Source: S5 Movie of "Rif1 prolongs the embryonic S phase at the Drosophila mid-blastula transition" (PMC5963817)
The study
The authors film living Drosophila melanogaster embryos to ask how the length of S phase (DNA replication) is controlled in early development, and what the chromatin-binding protein Rif1 has to do with the replication timing of satellite DNA (large blocks of repeats).

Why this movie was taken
It follows nuclei late in S phase of cell cycle 15, when division is no longer synchronous across the embryo and the satellite sequences are grouped in a chromocenter in the apical part of each nucleus. Green is Rif1-GFP (endogenous Rif1 tagged with EGFP); magenta is mCherry-PCNA, a replication protein whose recruitment to a region marks active DNA replication there. No injection or mutation is mentioned for this movie. Single merged panel; z stacks every 1 min, 100× oil objective; images are normally z projections. The printed clock (h:min:s) runs from 0 to about 33 min, apparently from the start of filming, not of S phase. No scale bar is visible.

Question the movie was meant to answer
Where are the Rif1 and PCNA signals relative to each other within the nuclei, and how does each change over time?

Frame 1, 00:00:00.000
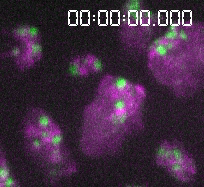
These are embryonic nuclei late in S phase of cycle 15, with much of the satellite DNA apparently still held back by Rif1 while replication proceeds beside it. Satellites are megabase-scale blocks of repeats, gathered here into an apical chromocenter, and in this longer post-blastoderm S phase different satellites replicate late and on their own schedules. In other work, Rif1 bound to chromatin recruits the phosphatase PP1, which opposes the kinases (DDK and CDK) that activate loaded MCM helicases, so origins under Rif1 stay unfired. PCNA, the sliding clamp for DNA polymerase, gathers where forks are running.

In the large central nucleus, Rif1 sits in two compact, intense foci plus a fainter cluster. PCNA fills the nucleoplasm as a dimmer, probably largely unengaged pool, and concentrates in patches: one directly abuts a Rif1 focus, and another at the nuclear edge has little Rif1. The neighbours also carry several Rif1 foci with PCNA between or beside them, though a few foci overlap with PCNA, which projection through depth could produce. Focus number and brightness differ between nuclei, as expected if they are not synchronous, but depth could contribute. The movie can now test whether each satellite loses Rif1 before it gains PCNA; one frame cannot show that order.

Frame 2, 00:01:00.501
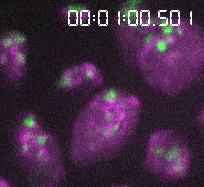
In the central nucleus, Rif1 still holds the top satellite, while the middle one has dimmed to a faint remnant within a minute. This is not good evidence for release: the PCNA patch just beneath that focus dims in the same minute, and the nucleus has shifted, so this part of the chromocenter has probably moved out of the best depth. True release would lower Rif1 while PCNA at the site held steady or rose. The lower Rif1 cluster is still present, now spread beside several weaker PCNA patches.

In the neighbours, several bright Rif1 foci persist with PCNA between them, while one focus in the small nucleus beside the central one now overlaps PCNA, either from early fork activity or from projection. Satellites in most nuclei therefore still appear to be held back, and no site yet shows Rif1 falling as PCNA rises.

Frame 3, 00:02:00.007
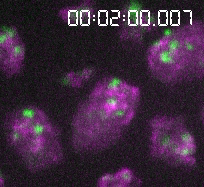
Rif1 holds three satellites in the central nucleus while forks work right beside them, so this interval shows no release. The middle site is again a compact Rif1 focus, with the nucleus's strongest PCNA patch against and partly over it. Both markers brighten there together, as expected if the site has returned to the imaged depth rather than rebound Rif1. The lower cluster has also sharpened into a distinct focus, and the top one persists.

The PCNA patch probably marks a neighbouring, already licensed block of repeats, or the first forks entering the middle satellite; projection cannot separate these. The left neighbour keeps its two strong Rif1 foci largely apart from PCNA, whereas the lower-right nucleus has weaker Rif1 partly overlapping PCNA, consistent with a different stage of S phase. The small nucleus above the central one dims in both markers together, suggesting it is leaving the imaged depth rather than finishing replication.

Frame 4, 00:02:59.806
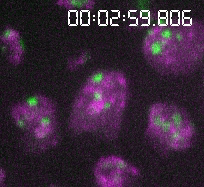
Rif1 still holds the same three satellites in the central nucleus, and the strongest replication now looks like it lies in a separate block of repeats between two of them. Last minute the brightest PCNA patch pressed against and partly over the middle Rif1 focus. Now PCNA forms a broader patch below that focus and beside the lower one, with little Rif1 inside it. This favours a neighbouring satellite already free of Rif1 over first forks entering the middle one, although the middle focus still has some PCNA signal mixed in. Forks running next to silent repeats suggest that Rif1's block is local to the chromatin it binds.

The left neighbour shows the same arrangement, with a PCNA patch directly beneath one Rif1 focus while its brightest focus stays clear. The lower-right nucleus keeps several weak, diffuse Rif1 foci among PCNA, probably at a different stage. No focus shows a convincing Rif1 loss followed by PCNA gain, so that order remains untested.

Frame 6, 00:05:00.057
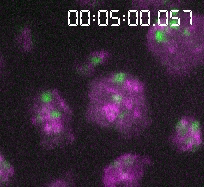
Rif1 still holds the top and middle satellites of the central nucleus while replication strengthens in the Rif1-poor chromatin between and beside them. All three Rif1 foci have dimmed modestly over two minutes, the lower one to a faint smear. The two main foci of the left neighbour dim over the same two minutes, one of them to a similar degree, so a shared change in depth or signal explains this more simply than release of particular satellites. None of the dimming central foci shows PCNA taking its place.

PCNA has become a stronger, well-separated patch below the middle focus, supporting a neighbouring satellite in active replication, and another patch has brightened beside the top focus. Forks can therefore run at high density next to repeats that remain silent, as expected if the Rif1–PP1 block is local.

The small nucleus above the centre shows a clear Rif1 focus again, confirming that its earlier dimming reflected depth rather than completed replication.

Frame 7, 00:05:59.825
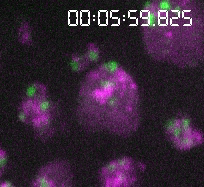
Replication in the central nucleus is concentrated in the satellite block beside the middle Rif1 focus, which still holds its own repeats. The PCNA patch has brightened and now extends up to the middle site, where Rif1 looks looser and mixed with PCNA along the facing edge. Forks entering as Rif1 detaches would look like this, but a similar overlap came and went earlier while the focus kept its Rif1, so two adjacent satellites overlapping in projection is at least as likely.

The top satellite is strongly Rif1-bound and largely free of PCNA, so its origins remain blocked. The lower site keeps a faint Rif1 focus with no PCNA patch, so weak Rif1 signal there has not been followed by visible replication.

The left neighbour's two main Rif1 foci persist beside active PCNA patches, and the small nucleus above the centre now shows two Rif1 foci, consistent with more of it entering the imaged depth.

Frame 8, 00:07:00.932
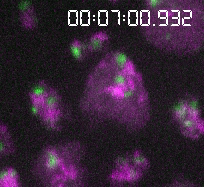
Rif1 still holds all three satellites in the central nucleus, and forks run in the chromatin between and beside them rather than inside them. The middle focus is compact again and sits clear of the brightest PCNA patch, which supports two neighbouring satellites overlapping in projection a minute ago rather than forks entering it. The lower focus is a distinct spot pressed against that same PCNA patch, and the top one remains strong.

PCNA also runs as a band along the nucleus's flank, beginning right beside the top Rif1 focus, so late-replicating DNA that lacks Rif1 is active there too. The nucleus has moved and changed outline, so the band's more continuous look need not mean that more DNA has fired.

In the left neighbour, one Rif1 focus dims amid PCNA while another sharpens. Such opposite changes could mean site-specific release, but a tilt in depth would do the same.

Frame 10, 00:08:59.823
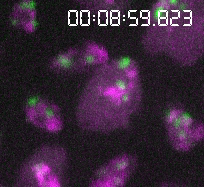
Late replication in the central nucleus is narrowing to fewer sites, while Rif1 still holds its three satellites. The PCNA band along the flank shrinks over two minutes to a small patch beside the top Rif1 focus. Those forks may be finishing and unloading their clamps, though the nucleus has also shifted. The block beside the middle focus remains strongly PCNA-loaded, as expected for a large repeat array that takes minutes to copy.

The lower-left neighbour gives the best candidate yet for a handover. Its distinct Rif1 focus becomes paler and more mixed with PCNA, then PCNA dominates the site, in the same direction at both steps. That would fit Rif1 leaving as origins fire, but projection of an adjacent replicating satellite could mimic it. The left neighbour also loses its smallest Rif1 focus, without a clear PCNA patch replacing it, so depth is equally plausible.

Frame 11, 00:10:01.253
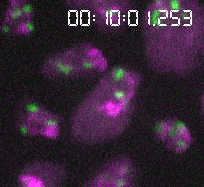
Replication in the central nucleus now centres on one Rif1-poor satellite block, while Rif1 still holds at least two others. The PCNA patch there is rounder and very bright, as expected with many forks still copying a large repeat array. The patch beside the top Rif1 focus is weaker, a thin band in this frame, which could mean fewer forks there or only a tilt of the nucleus. The top and middle satellites keep compact Rif1. The lower one is reduced to a pale smear at the edge of the PCNA patch, but it has faded and returned before, so release is unproven.

The lower-left neighbour strengthens the handover candidate: its pale, mixed site is now strongly PCNA-loaded with no distinct Rif1, a further step in the same direction, although part of this nucleus lies outside the field.

The left neighbour again shows a small Rif1 focus at its edge, so its absence a minute earlier was probably depth. Another of its foci is now paler where it meets PCNA.

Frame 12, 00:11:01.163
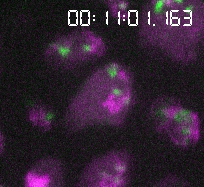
Rif1 still holds the top and middle satellites in the central nucleus while forks keep copying the block beneath them. That PCNA patch is slightly broader and less compact, and it now touches the middle focus, which is smaller and dimmer. This could be early release, but this focus has loosened and recovered before. The lower site is a pale spot of mixed Rif1 and PCNA at the patch's edge. A separate PCNA patch sits beside the top focus, so forks remain active in the Rif1-poor chromatin there.

In the lower-left neighbour, the handover site stays strongly PCNA-loaded with no distinct Rif1, so the exchange has not reversed, as the depth-driven flickers did.

The left neighbour shrinks and loses both its bright PCNA patch and most of its Rif1 foci, probably by leaving the imaged depth, so its paling focus cannot be judged. In the lower-right nucleus, PCNA strengthens along the edge around weak, diffuse Rif1, perhaps as more late DNA begins replicating.

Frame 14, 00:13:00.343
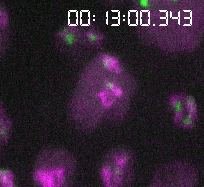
The central nucleus is starting to hand its held-back satellites over to replication. At the top satellite, PCNA that lay beside Rif1 two minutes ago becomes a strong patch over the same site, while Rif1 drops by about a third to a paler but still distinct focus. The middle satellite follows, its shrinking Rif1 focus becoming edged by PCNA, and PCNA now fills the position near the pale lower site. Rif1 falls as PCNA rises, in the same direction at both steps, which depth drift alone explains poorly. Substantial Rif1 is still present when PCNA first covers the top site, so either early forks start before Rif1 has cleared or the two lie at different depths in projection. Local loss of Rif1–PP1 probably lets kinases fire these origins.

The older PCNA block opens into a dim-centred arc, perhaps because some of its forks have finished.

The lower-left handover site stays PCNA-loaded. The nucleus directly below the centre is left with one weak Rif1 focus beside bright PCNA, perhaps at a similar point. The lower-right nucleus keeps bright Rif1 foci, but its shrinking profile suggests a change in depth.

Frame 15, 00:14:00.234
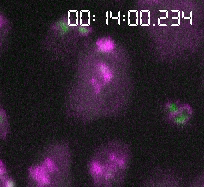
The central nucleus nearly completes the handover at its top satellite: most of the remaining Rif1 goes within this one minute, leaving only a diffuse trace, and PCNA fills the site as a compact, very bright patch. After a slower start, the sharp drop fits an array releasing Rif1 almost together; in other work on cycle 14, each Rif1 hub disperses abruptly just before its satellite replicates (PMC9245680). The middle satellite follows, its pale Rif1 remnant sitting within a PCNA patch extending toward the lower site. The small nucleus above and the nucleus to the right still hold two Rif1 foci each, so bleaching does not explain the loss, and release seems to be set by each nucleus's own progress.

The older replicating block shrinks from an arc to a weak strip, supporting the idea that its forks are finishing and unloading PCNA, though depth could contribute. Satellites therefore appear to replicate in overlapping succession.

The nucleus directly below the centre also loses most of its last weak Rif1 focus as its PCNA patches brighten, a similar exchange at nearly the same time. The lower-left handover site remains PCNA-loaded. The upper-right nucleus's intense focus is no longer in view, so it cannot be judged.

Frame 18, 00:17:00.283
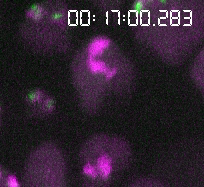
The central nucleus has now lifted Rif1's block from all the satellites we can follow, and its chromocenter is replicating as a nearly continuous mass. The last pale Rif1 at the middle satellite disappears over the next minute or two. PCNA there strengthens most after that loss, supporting release before full fork loading. The top PCNA patch enlarges and then joins the middle one through a bridge, perhaps as intervening repeats fire, although reorientation could also align them. The older block's weak strip is no longer distinguishable.

The nucleus directly below has no clear Rif1 left, and its PCNA gathers into two compact patches. In the lower-left handover nucleus, PCNA fades stepwise until only the diffuse pool remains, as expected when forks finish and clamps unload, though its apical chromocenter may have left the imaged depth.

The small nucleus above keeps two Rif1 foci, and an intense focus reappears near the upper-right nucleus, so bleaching still cannot explain the central loss.

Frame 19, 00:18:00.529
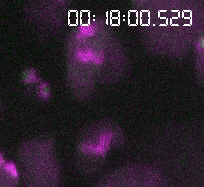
The central nucleus is probably beginning to finish its last satellites. With no Rif1 focus returning, its PCNA patches dim and the bridge between them fades into the diffuse pool, leaving two separate blocks. Completed forks unloading their clamps would do this, starting with the smallest or least densely replicating stretch. However, the nucleus has also moved and this is only one interval, so depth could contribute. The earlier "nearly continuous mass" was at best brief, and may partly have been two satellites aligned in projection.

The nucleus below dims as well, its two PCNA patches now joined in a weaker bent band. The patch at the lower-left edge stays bright, so bleaching across the field is an unlikely cause.

The small left neighbour may be starting its own handover: Rif1 pales at both sites while PCNA strengthens beside one and around the other, opposite changes that a uniform dimming would not produce. The Rif1 foci of the upper nuclei have moved out of view, so their loss says nothing about release.

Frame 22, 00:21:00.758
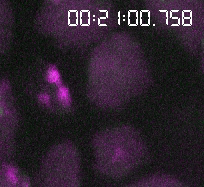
The central nucleus has probably finished copying its satellites. Its PCNA patches shrink over the first minute, disappear by the second and do not return, while the diffuse PCNA pool still fills a well-defined nucleus with no Rif1 foci. Completed forks unloading their clamps would produce this and would mark the end of S phase. Neighbours keep their PCNA patches over the same minute, so a focus shift of the whole field is unlikely, though this chromocenter alone could have drifted. The top satellite thus replicated for about five minutes after losing Rif1, fast for a large repeat array and suggesting many origins fired together. The nucleus below follows, its PCNA band contracting to one weak patch.

The small left neighbour now repeats the handover. Its pale Rif1 thins into PCNA-containing sites and is gone from both by the end, when PCNA there is brightest. A third PCNA patch also appears, perhaps another satellite firing or coming into depth. This strengthens the case that Rif1 loss precedes full fork loading, on each nucleus's own schedule.

To the right of the nucleus below, a whole cell is filled with weak, even PCNA and Rif1, with no nucleus inside. This is how both proteins look once the nuclear envelope has opened, so this cell is probably in mitosis.

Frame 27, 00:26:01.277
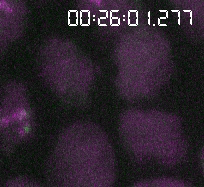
The small left neighbour now probably finishes its satellites, repeating the end of S phase already seen in the central nucleus. Its three PCNA patches stay strong for about a minute after Rif1 is gone, then dim stepwise, leave one small focus at its edge, and vanish about five minutes after Rif1 was lost. Forks ending at different times and unloading clamps into the soluble pool would explain this, though its widening profile suggests that a change in depth also contributes.

A nucleus at the right edge shows the opposite end of the cycle. In the area of the cell that looked mitotic, it appears at 22 min as a small, round body rimmed by Rif1 with little PCNA. A minute later PCNA fills it in bright, patchy form beneath a cap of Rif1. This is probably a daughter nucleus that loads Rif1 before its first forks start, so its satellites are already blocked when S phase begins; the same study's movie of mitosis 14 shows that order.

The central nucleus shows only diffuse PCNA and no Rif1 foci for the whole interval, so it is probably in G2. The nucleus below loses its last weak patch within about two minutes.

At the left edge, another nucleus still has Rif1 foci when it comes into view. PCNA then gathers beside and partly over them while Rif1 persists, perhaps an earlier stage of the handover.

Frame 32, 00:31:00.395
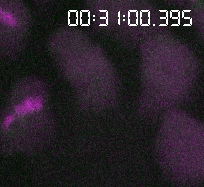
The nucleus entering from the left edge completes another handover: its satellites lose Rif1 and then replicate at full strength. Its Rif1 fades over about two minutes to one small focus and a pale rim on a growing PCNA patch, and is gone by 29 min. PCNA becomes brightest and most compact only then. PCNA already overlaps the fading Rif1, so some forks probably start before clearance is complete. By the end the mass is an elongated band with a smaller separate piece, perhaps as satellites shift apart or as some forks finish.

The large lower nucleus enters mitosis. Between 26 and 28 min PCNA leaves it first while Rif1 stays for about a minute longer; then both spread into a weak, even haze across the cell. The envelope opening explains this, whereas leaving the imaged depth would dim both markers together; the same study's movie of mitosis 14 shows this order too. The chromosomes carry neither marker brightly at this stage, so they are not expected to be seen. This is the lower-left nucleus that handed over early and lost its PCNA patches at about 16–17 min, so G2 there lasts roughly ten minutes, and mitosis begins only after its satellites appear copied.

The other neighbours that finished earlier keep only diffuse PCNA with no Rif1 foci, as expected in G2.

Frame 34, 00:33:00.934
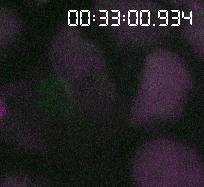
A new nucleus is re-forming beside the left nucleus, and it loads Rif1 before PCNA. In the last frame a small, round body with a faint Rif1 rim and even less PCNA than its surroundings appears at the edge of the dividing cell's haze, about five minutes after that cell's envelope opened. It is probably one of the daughters at mitotic exit, its chromatin collecting Rif1 before PCNA is imported; the same study's movie of mitosis 14 shows such Rif1-only nuclei filling with PCNA about a minute later. The sister is not visible, so parentage is likely rather than proven.

In the left-edge nucleus that has just handed over, Rif1 does not return. Its PCNA band becomes a single compact patch, as if the smaller piece finished or moved out of the field, and the nucleus then drifts off, so the end of its S phase is not recorded. The upper-left nucleus loosens and dims its PCNA patch, then shows only the diffuse pool, which fits forks ending and clamps unloading, though it too is partly outside the field. The right-hand nuclei keep clear outlines, diffuse PCNA and no Rif1 foci, probably in G2.

Across the movie, Rif1 loss generally precedes peak PCNA at each satellite, with brief overlap.

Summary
Rif1 holds back satellite replication late in S phase, and each satellite reaches full replication as Rif1 leaves. In other work, Rif1 recruits PP1, which opposes the kinases that activate origins. From 0 to about 11 min, the central nucleus keeps Rif1 on its top and middle satellites, while PCNA marks forks in a Rif1-poor block beside them. Brief dips in single Rif1 foci reversed and were probably depth changes. Between 11 and 14 min, the top satellite exchanges most of its Rif1 for strong PCNA, with the sharpest drop in the last minute; the middle one is clear of Rif1 by about 16 min. PCNA patches dim from 18 min and are gone by 20 min, probably the end of S phase. Neighbours run the same sequence on their own schedules: a lower-left nucleus hands over at about 7–10 min, a small left nucleus loses Rif1 by 21 min and PCNA patches by 26 min, and a left-edge nucleus loses Rif1 between 26 and 29 min. The cycle then continues. The lower-left nucleus, probably in G2 from about 17 min, enters mitosis at 27–28 min, releasing PCNA and then Rif1 into the cytoplasm. Probable daughter nuclei, one at the right edge at 22 min and one at 33 min, load Rif1 before PCNA.

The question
Rif1 and PCNA mostly occupy separate, often touching regions of the chromocenter, with overlap mainly while Rif1 is fading. Rif1 foci persist, then disappear and do not return before mitosis; PCNA gathers at the same sites, peaks once Rif1 is undetectable or nearly so, then disperses. The movie answers location and overall sequence clearly: compare 0, 5 and 11 min (Rif1 beside PCNA), 13–14 min (exchange), 17 min (PCNA without Rif1 in the central nucleus) and 20–21 min (patches gone). It answers the exact order only partly: PCNA already covers the top site at 13 min with about two-thirds of its Rif1 left, and one-minute sampling and projection cannot show whether forks have really entered it. It does not test whether Rif1 loss causes firing.

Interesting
First, the central nucleus holds two satellites for at least 11 min, then releases both within a few minutes, and the nucleus below does so at nearly the same time while others wait. A rise in kinase activity with a threshold for each Rif1 hub, as proposed for cycle 14 (PMC9245680), could explain this. Confidence is moderate; imaging a CDK sensor with Rif1, or inhibiting CDK or DDK before release, would test it.

Second, Rif1 foci stay away through G2, yet probable daughter nuclei collect Rif1 before PCNA. High kinase activity might keep Rif1 off chromatin until mitotic exit, so that the next S phase starts with satellites already blocked. Confidence is high that Rif1 appears first in the right-edge nucleus, moderate for parentage, and low for the kinase; following both daughters with a histone marker, or inhibiting CDK in G2, would test it.

Third, a Rif1-poor block replicates directly beside Rif1-bound satellites and fades as they fire. It may be a different repeat that released Rif1 earlier or never bound it, so Rif1's block may act very locally. Confidence is moderate for adjacency and low for identity; live labels for specific satellites, with faster, finer z sampling, would settle it.

